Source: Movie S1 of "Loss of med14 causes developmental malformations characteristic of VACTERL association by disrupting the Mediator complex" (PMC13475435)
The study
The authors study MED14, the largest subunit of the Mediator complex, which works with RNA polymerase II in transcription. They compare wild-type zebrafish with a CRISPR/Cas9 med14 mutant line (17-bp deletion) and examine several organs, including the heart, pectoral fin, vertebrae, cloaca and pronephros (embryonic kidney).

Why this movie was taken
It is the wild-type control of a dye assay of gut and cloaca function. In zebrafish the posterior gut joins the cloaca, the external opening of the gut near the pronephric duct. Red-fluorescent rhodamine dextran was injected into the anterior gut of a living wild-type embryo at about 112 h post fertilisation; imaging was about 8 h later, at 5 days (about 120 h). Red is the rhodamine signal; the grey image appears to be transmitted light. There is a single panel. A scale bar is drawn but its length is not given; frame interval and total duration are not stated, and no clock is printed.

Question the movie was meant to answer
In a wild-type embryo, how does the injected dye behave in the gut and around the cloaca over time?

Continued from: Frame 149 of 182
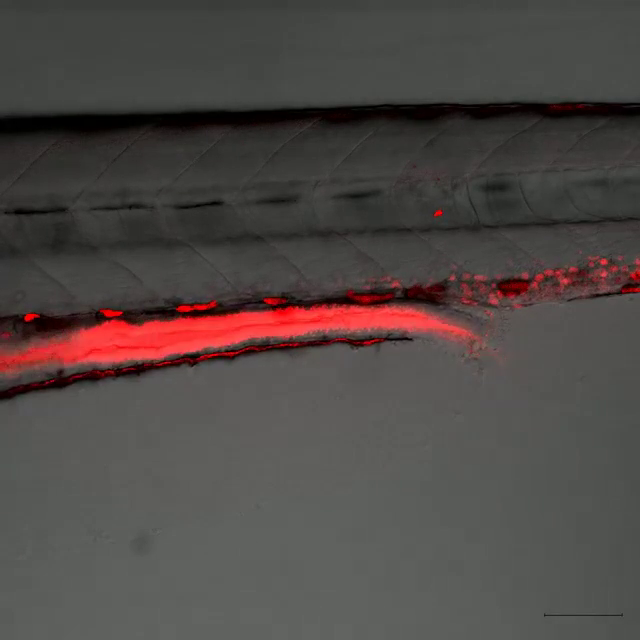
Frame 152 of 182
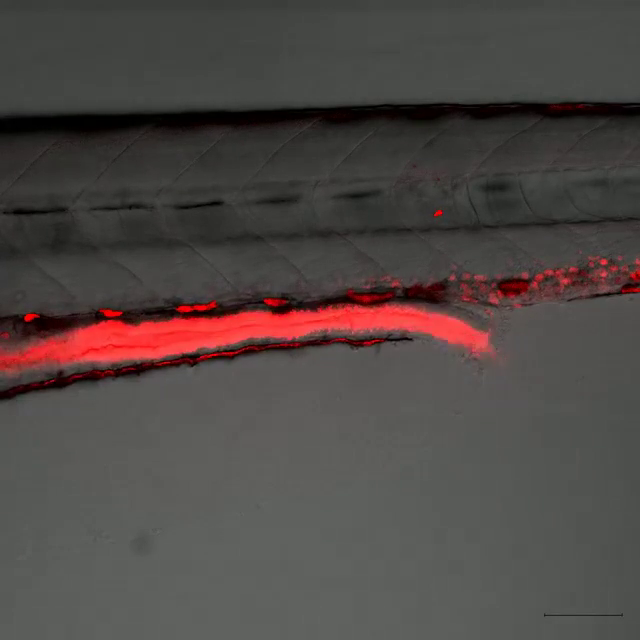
The hindgut ends its pause with a seventh broad pulse, opening the outlet within one frame step. The wave that had just narrowed the far-forward lumen and swollen the hindgut ahead of it now reaches the outlet. The terminal strand becomes a wide, flared dextran column at the vent, with none of the visible bend-to-vent staging of the sixth pulse. As it fills, the hindgut just upstream slims: its dye pulls away from the dorsal pigment and its ventral edge draws inward. Circular muscle there has probably squeezed this local load into the outlet, as in the fourth pulse, though a simultaneous drop in vent resistance could produce the same sudden filling.

The outlet then stays broad while the fringe in the water barely grows, so the terminal gut is distended but has discharged little so far. The far-forward neck hardly changes now because its narrowing came just before the opening, which fits a push that starts upstream and arrives at the vent a few frames later. Only a short stub of dye marks the rear of the vent, so the recess behind it has not clearly refilled.

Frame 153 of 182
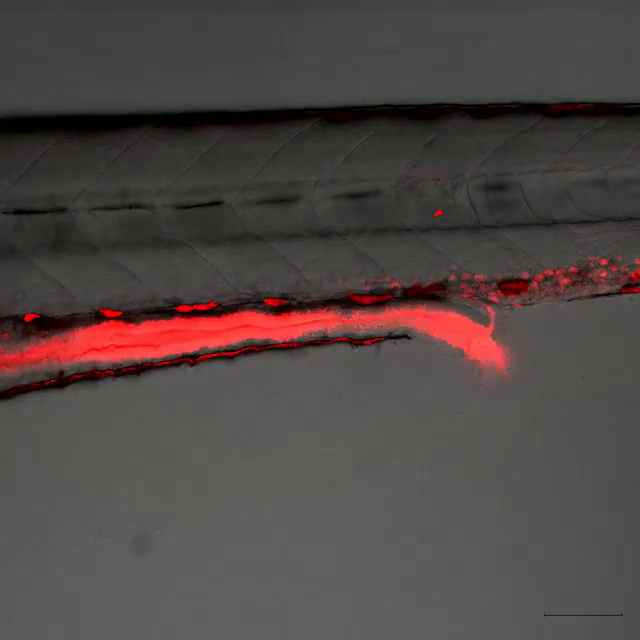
The seventh pulse turns from filling into forceful discharge as the distal hindgut squeezes down behind it. In a single frame step, the segment just before the bend loses much of its dextran: its edges draw in, mainly ventrally, leaving a bright strand and a dim, speckled film. Meanwhile the terminal gut widens and its dye mass pushes farther out through the vent, with a slightly larger fringe in the water. Loss upstream paired with gain downstream, while the reservoir farther forward barely changes, fits strong local circular-muscle contraction transferring this load tailward. The collapsed segment may also limit backflow.

The hooked line behind the outlet now fills sharply, having been only a stub when the terminal gut first opened. This delay suggests that dye enters the recess from the vent only once the mass pushes past its junction or pressure there rises. The recess could be the end of the pronephric duct or a groove beside it; the frames do not settle which.

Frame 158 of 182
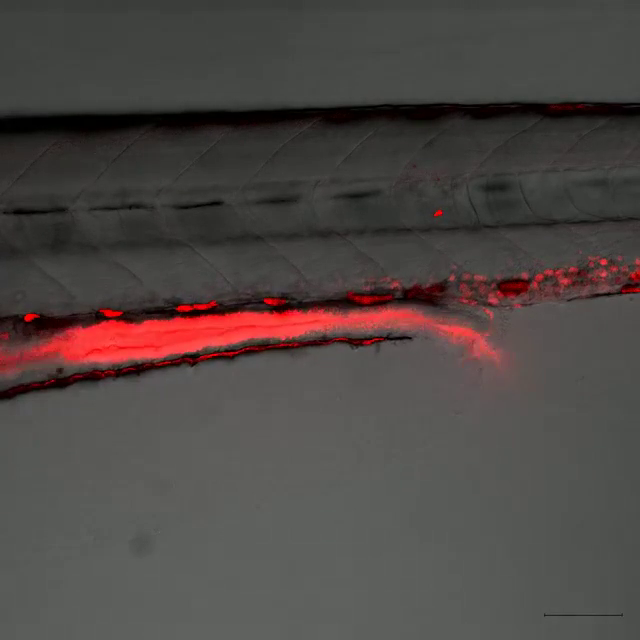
The hindgut finishes its seventh pulse with a squeeze that appears to pass tailward. Having collapsed the distal segment, the narrowing reaches the bend, where dextran draws in from the ventral side while the mass at the vent stays bright. That mass then shrinks to a frayed strand, and a faint haze spreads in the water, so some contents truly left. This segment-to-bend-to-vent order fits a short wave of circular-muscle contraction, although elastic recoil may help close the outlet.

Behind the squeeze, the distal segment regains a smoother but dimmer dye column as the outlet empties. Its wall has probably relaxed and admitted contents from the reservoir, though slight backflow is possible. Far forward, the lumen narrows and dims behind a blunt shoulder of dye, consistent with muscle there pushing the next load tailward.

The line behind the outlet fades more slowly than the flare, leaving a small remnant at its upper end, which favours brief retention in a recess without identifying it as the pronephric duct.

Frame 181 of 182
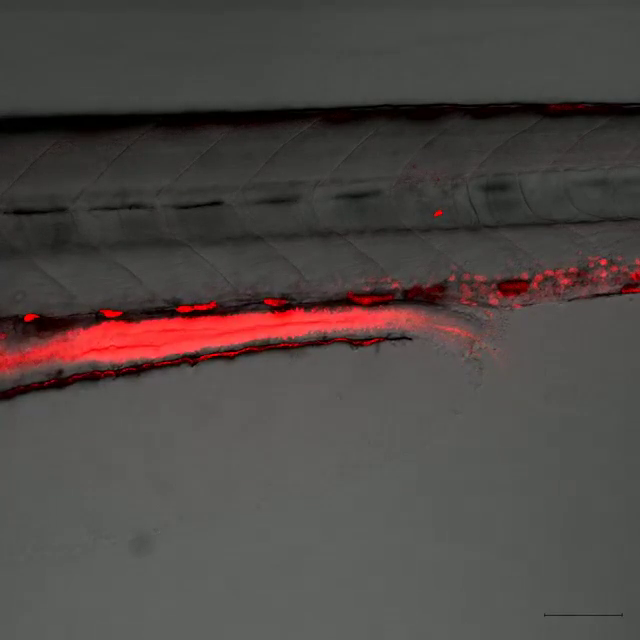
The hindgut keeps its rhythm behind a nearly closed vent and begins to reload in small steps. The last dextran leaves the terminal gut early, the haze in the water disperses, and pale wall tissue flanks only a thin broken strand for the rest of the interval. About every ten frames the far-forward lumen pinches and dims, then refills, and the distal segment that the seventh pulse had squeezed gains a little dye just afterward. The last of these waves adds the most, and the dye front reaches almost to the bend. The bend itself stays thin, so circular muscle is probably still pushing contents tailward, but too little has gathered near the outlet to press it open, or the outlet resists more.

The distal segment remains emptier than before the seventh pulse, so that pulse removed a load the waves have not yet replaced.

Mostly unlabelled, speckled material still clings at the opening, probably mucus or debris. The remnant in the recess behind the vent almost disappears, so dye there is cleared or diluted; urine flow could do this if it is the duct's end, but that remains a guess.

Overall, this wild-type gut has an open, working outlet that releases dye in partial pulses, driven by a fairly regular rhythm of which only some beats open the vent.

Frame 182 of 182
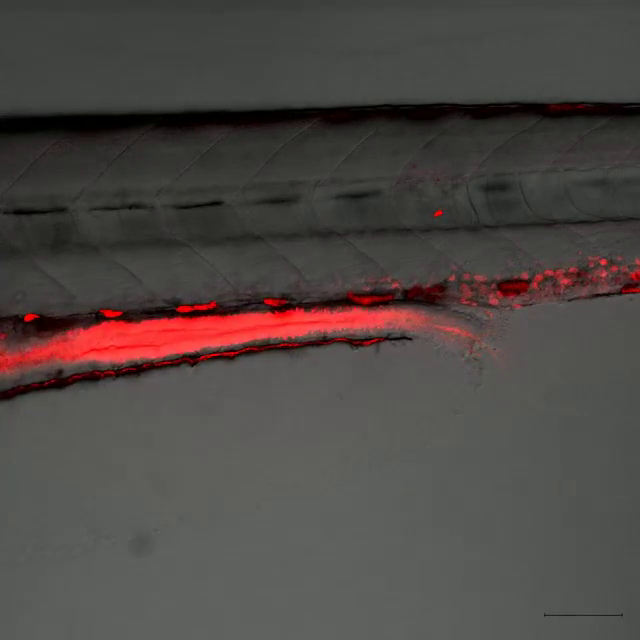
The hindgut holds its load, and nothing visibly changes across this last frame step. The dextran column still fills the distal segment almost to the bend, only a thin, broken strand lies in the terminal gut, and no new dye reaches the water. Since earlier openings took about one frame step, the lack of any change here shows that no pulse is starting, but it cannot tell us when the next would come.

The movie therefore ends just after one of the regular waves, with the wild-type outlet nearly closed in front of a partly reloaded distal hindgut. That fits the earlier waves that stopped short of the vent, and it probably reflects outlet resistance together with a push too weak to overcome it. The cell-sized bodies around the caudal vein also keep their places, again favouring dextran held in resident cells.

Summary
The hindgut works as a rhythmic pump behind a narrow, distensible outlet. Its wall muscle probably pushes contents tailward in waves, while resistance at the vent holds them until the channel yields. The frame interval is unknown, so times are frame numbers. Throughout the movie, the far-forward lumen narrows and then the distal hindgut swells about every ten frames (10.4 on average); only some of these waves open the vent. At frame 1 dextran already filled the lumen to the vent, and through frame 24 weak waves reached only the bend. A first pulse discharged dye twice (33 and 37) and closed by 44. Several waves then stopped at the bend, the last thickening the outlet strand without a flare, before a second pulse (about 79–85). Pulses three to six followed on successive waves (opening at about 90, 100, 109 and 119). A small flare came near 132, the next wave failed, and a seventh pulse ran from about 150 to 158. Later waves refilled the distal segment in part, and the outlet stayed nearly closed to frame 182. Several pulses showed narrowing that passed from the distal segment or bend to the vent, fitting circular-muscle contraction with some elastic recoil. Each released only part of the load.

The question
In this wild-type larva, the dye moves along the hindgut, pauses before the vent and leaves through an open cloaca in repeated, partial pulses. The movie answers this clearly for one animal. Frame 79 shows the outlet filled to the vent, frame 104 shows dextran escaping into the water, and frames 149 and 182 show the nearly closed state before and after a pulse. Frames 152–158 best link distal squeezing to discharge. The answer is only partial on mechanism and rate: muscle and sphincter activity are inferred, some backflow is possible, and no time scale is given. Transit from the injection site happened before imaging. The mutant is not shown here; in the paper's Movie S2 the mutant's dye column barely changes, with no comparable rhythm.

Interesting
First, expulsion is intermittent although the wave rhythm is fairly regular. Other zebrafish larvae show weak tailward waves at about 1.4–1.7 cycles per minute at 4–7 days, probably slow waves, besides stronger expulsive contractions [PMC8821699]; if this is the same rhythm, ten frames would be roughly 40 s, which is a guess. What lets some waves open the vent, a stronger squeeze, a fall in outlet resistance or neural gating, is unresolved. I am confident of the pattern, unsure of the cause. Timed calcium imaging of enteric neurons and muscle, with neural blockade or controlled filling, would test it.

Second, a hooked line behind the outlet fills with many flares and fades afterward (clear at frames 100–104). Gut and pronephros open together at the cloaca at this age [PMC7426641], so dye may briefly reflux into the end of the pronephric duct, or just enter a surface groove. The filling is clear, its location unresolved. Confocal imaging in a pronephric reporter line would decide.

Third, cell-sized bodies around the caudal vein carry signal and stay put throughout. Scavenger endothelium and resident macrophages of the caudal vein clear particles from the blood in zebrafish embryos [PMC9665412] and may have taken up leaked dextran. I am fairly confident they are resident, less so of their identity or that the signal is dextran. Uninjected controls plus endothelial and macrophage reporters would test this.

